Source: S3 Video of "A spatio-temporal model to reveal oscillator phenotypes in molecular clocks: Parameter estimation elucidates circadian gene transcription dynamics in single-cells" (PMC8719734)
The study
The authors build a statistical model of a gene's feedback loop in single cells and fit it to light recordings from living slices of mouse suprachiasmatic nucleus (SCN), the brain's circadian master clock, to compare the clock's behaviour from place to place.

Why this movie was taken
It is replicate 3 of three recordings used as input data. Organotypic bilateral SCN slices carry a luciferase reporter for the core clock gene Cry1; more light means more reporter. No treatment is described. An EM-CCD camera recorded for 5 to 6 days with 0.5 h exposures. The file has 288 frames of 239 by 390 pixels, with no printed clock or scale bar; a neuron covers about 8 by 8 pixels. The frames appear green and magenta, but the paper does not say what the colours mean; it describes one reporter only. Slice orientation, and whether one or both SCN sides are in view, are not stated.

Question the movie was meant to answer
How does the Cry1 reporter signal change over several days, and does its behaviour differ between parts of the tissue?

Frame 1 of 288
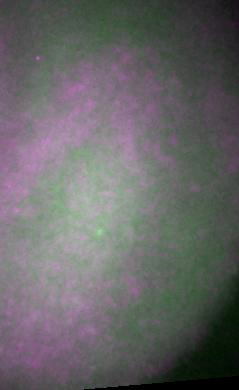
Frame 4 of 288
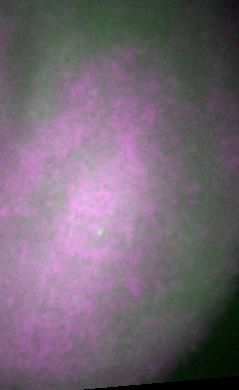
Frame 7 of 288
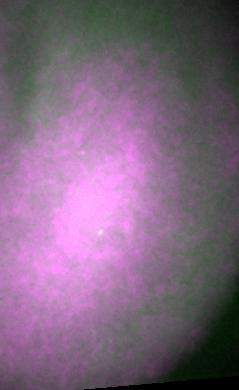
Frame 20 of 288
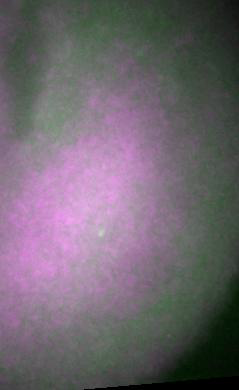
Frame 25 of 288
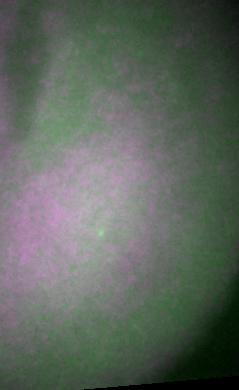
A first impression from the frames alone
A second daily signal pulses ahead of the probable Cry1 rhythm in every cycle. The background describes one reporter, but the frames show two display components in the same tissue with different timing and waveform. The second stays near a floor, rises around each trough of the first, and is high at frames 42, 91, 132-140, 183, 230 and 279. It then falls as the first climbs, peaking about 5.5 h ahead according to the notes. A time-shifted copy of one reporter would not give this different waveform. In other SCN slices, neuronal calcium leads Cry1-luc by a similar interval with a brief peak and long trough (PMC3666084). My inference is that an undescribed calcium indicator was co-recorded. If so, the dataset could support a joint regional fit of calcium and Cry1, beyond the one-gene model.

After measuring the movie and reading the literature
Unmentioned calcium-like signal precedes the Cry1 clock rhythm
All three movies hold a second, undescribed green recording that pulses briefly each day about 4 to 6 hours before the Cry1 clock-gene light peaks, most likely the daily rise in neuronal calcium that this laboratory had already published.

What was not tested comes first: nothing available shows directly what the green light is. No raw channel, label or control tissue could be obtained, so calcium is an inference.

The tissue shows two daily rhythms, not one. Red and blue carry the same slow rhythm. Green carries a short daily pulse on a long plateau, strongest in the central SCN. In the core green came first in 16 of 16 paired cycles across 3 of 3 slices, by 4.1-5.8 h (means 5.58, 5.14 and 5.25 h). Across tissue blocks it led in 4,698 of 4,763 block-cycles; nearly all exceptions are in Replicate 1. The exact lead depends on the measure: block peaks give about 6 h and cosine phase 7 h in the main movie. The first reader was right, except that the pulse peaks on the rise of the slow signal rather than its trough, and its floor climbs.

Could green be computed from the same light? The core trace does resemble its rate of change (r about 0.94), and amplitude maps agree too (0.87-0.92). But a derivative channel that I built has a wider spread of timing across tissue than green in 3 of 3 slices, and its pulses do not grow overall as green's do. Noise in small blocks is unrelated, although single-pixel noise and camera spikes partly leak between channels. Green barely moves while luciferase falls by more than half. It is a separate image.

The paper's plotted Replicate 1 traces match red/blue. Green appears in none of the six main figures or supplementary Figs A, B, C and F.

The same laboratory reported Cry1-luc following Syn-GCaMP3 calcium by 5.5 +/- 0.5 h, with a brief peak and long trough. Astrocyte reporters peak in antiphase to neuronal calcium. I put a neuronal calcium indicator at about 90%. The timing is thus already known. What is useful is that these public 'single reporter' files appear to contain matched calcium movies, while the authors name calcium coupling as future work. Whether calcium drives Cry1 is untested.

In these three slices Cry1 timing also varies more from place to place than green timing does (SD 0.64-0.80 against 0.37-0.42 h), reproducibly between odd and even cycles. Blurring narrows the gap in all three and closes it in one, so this remains a lead only.

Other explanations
1. Recoloured or derivative copy of luciferase (about 2%). FOR: core trace correlates 0.94-0.95 with d(luc)/dt plus a small share of luc; amplitude maps correlate 0.87-0.92 and block phases 0.46-0.74; at 16-24 px a weak correlation with the derivative (0.19-0.30) and an opposite one with luciferase (-0.20 to -0.31) remain, probably residual pulse shape. AGAINST: synthetic derivative has nearly twice green's phase spread in S3 and S2 (0.60 against 0.42 h in S1) and no overall growth; no rebound after camera spikes; a spot exceeds its surround by 29 in green and 7 in red (12 near one luciferase trough, so not green-only).

2. Bleed-through (under 1% as cause of the pulse). FOR: the spike and spot leakage above. AGAINST: green moves by at most a few levels while luciferase falls by more than half.

3. Astrocyte calcium or glutamate reporter (about 3%). FOR: spatially uniform phase, as reported for these. AGAINST: they peak near CT18.5, antiphase to neuronal calcium at CT6.5, so should follow Cry1, not lead it.

4. Another fluorescent daytime reporter such as voltage (about 4%). Voltage sensors peak with calcium; pixels cannot exclude this.

5. Autofluorescence, focus or drift (about 1%). AGAINST: pulse in 3 of 3 slices, concentrated in the SCN, weak in the top of the field.

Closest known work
NEAREST: PMC3666084 (Brancaccio 2013; opened by passages). Same laboratory, slice type, Cry1-luc with Syn-GCaMP3, lead 5.5 +/- 0.5 h, brief peak and long trough; calcium wave from dorsomedial to ventrolateral. Left as new here: only that these public files carry such a channel unlabelled, and a block map of the calcium-to-Cry1 interval in three slices, which I did not see in the passages read.

PMC7341843 (Patton 2020; opened by passages): Cry1-luc with pan-neuronal GCaMP6f; Cry1 phase differs between VIP and VPAC2 cells. Differs: cell-type-restricted luciferase, no whole-slice interval map seen.

PMC5290527 (2017; opened by passages): pixel maps of calcium, PER2 and their phase difference, calcium about 6 h ahead. Differs: PER2, not Cry1.

PMC5376383 and PMC11731042, opened by passages: phases of neuronal and astrocyte reporters; neuronal calcium waves of about 3 h.

PMC5562299: search result only, not opened.

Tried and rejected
Derivative recolouring was tested with a synthetic channel and rejected; bleed-through, saturation and a time-shifted copy (best correlation 0.85-0.89) were also rejected. Growth of the lead over cycles (S1 4.5->5.7 h, S2 4.2->5.9 h, S3 5.5->5.8 h) is confounded by the rising green baseline and record start, and is not claimed. A bleed of green into the paper's 12 h residual (S1 Fig A) was considered but not tested. The first spatial script stopped on missing values after S3; the rerun masked them, and the injected-delay control was then completed in all three.

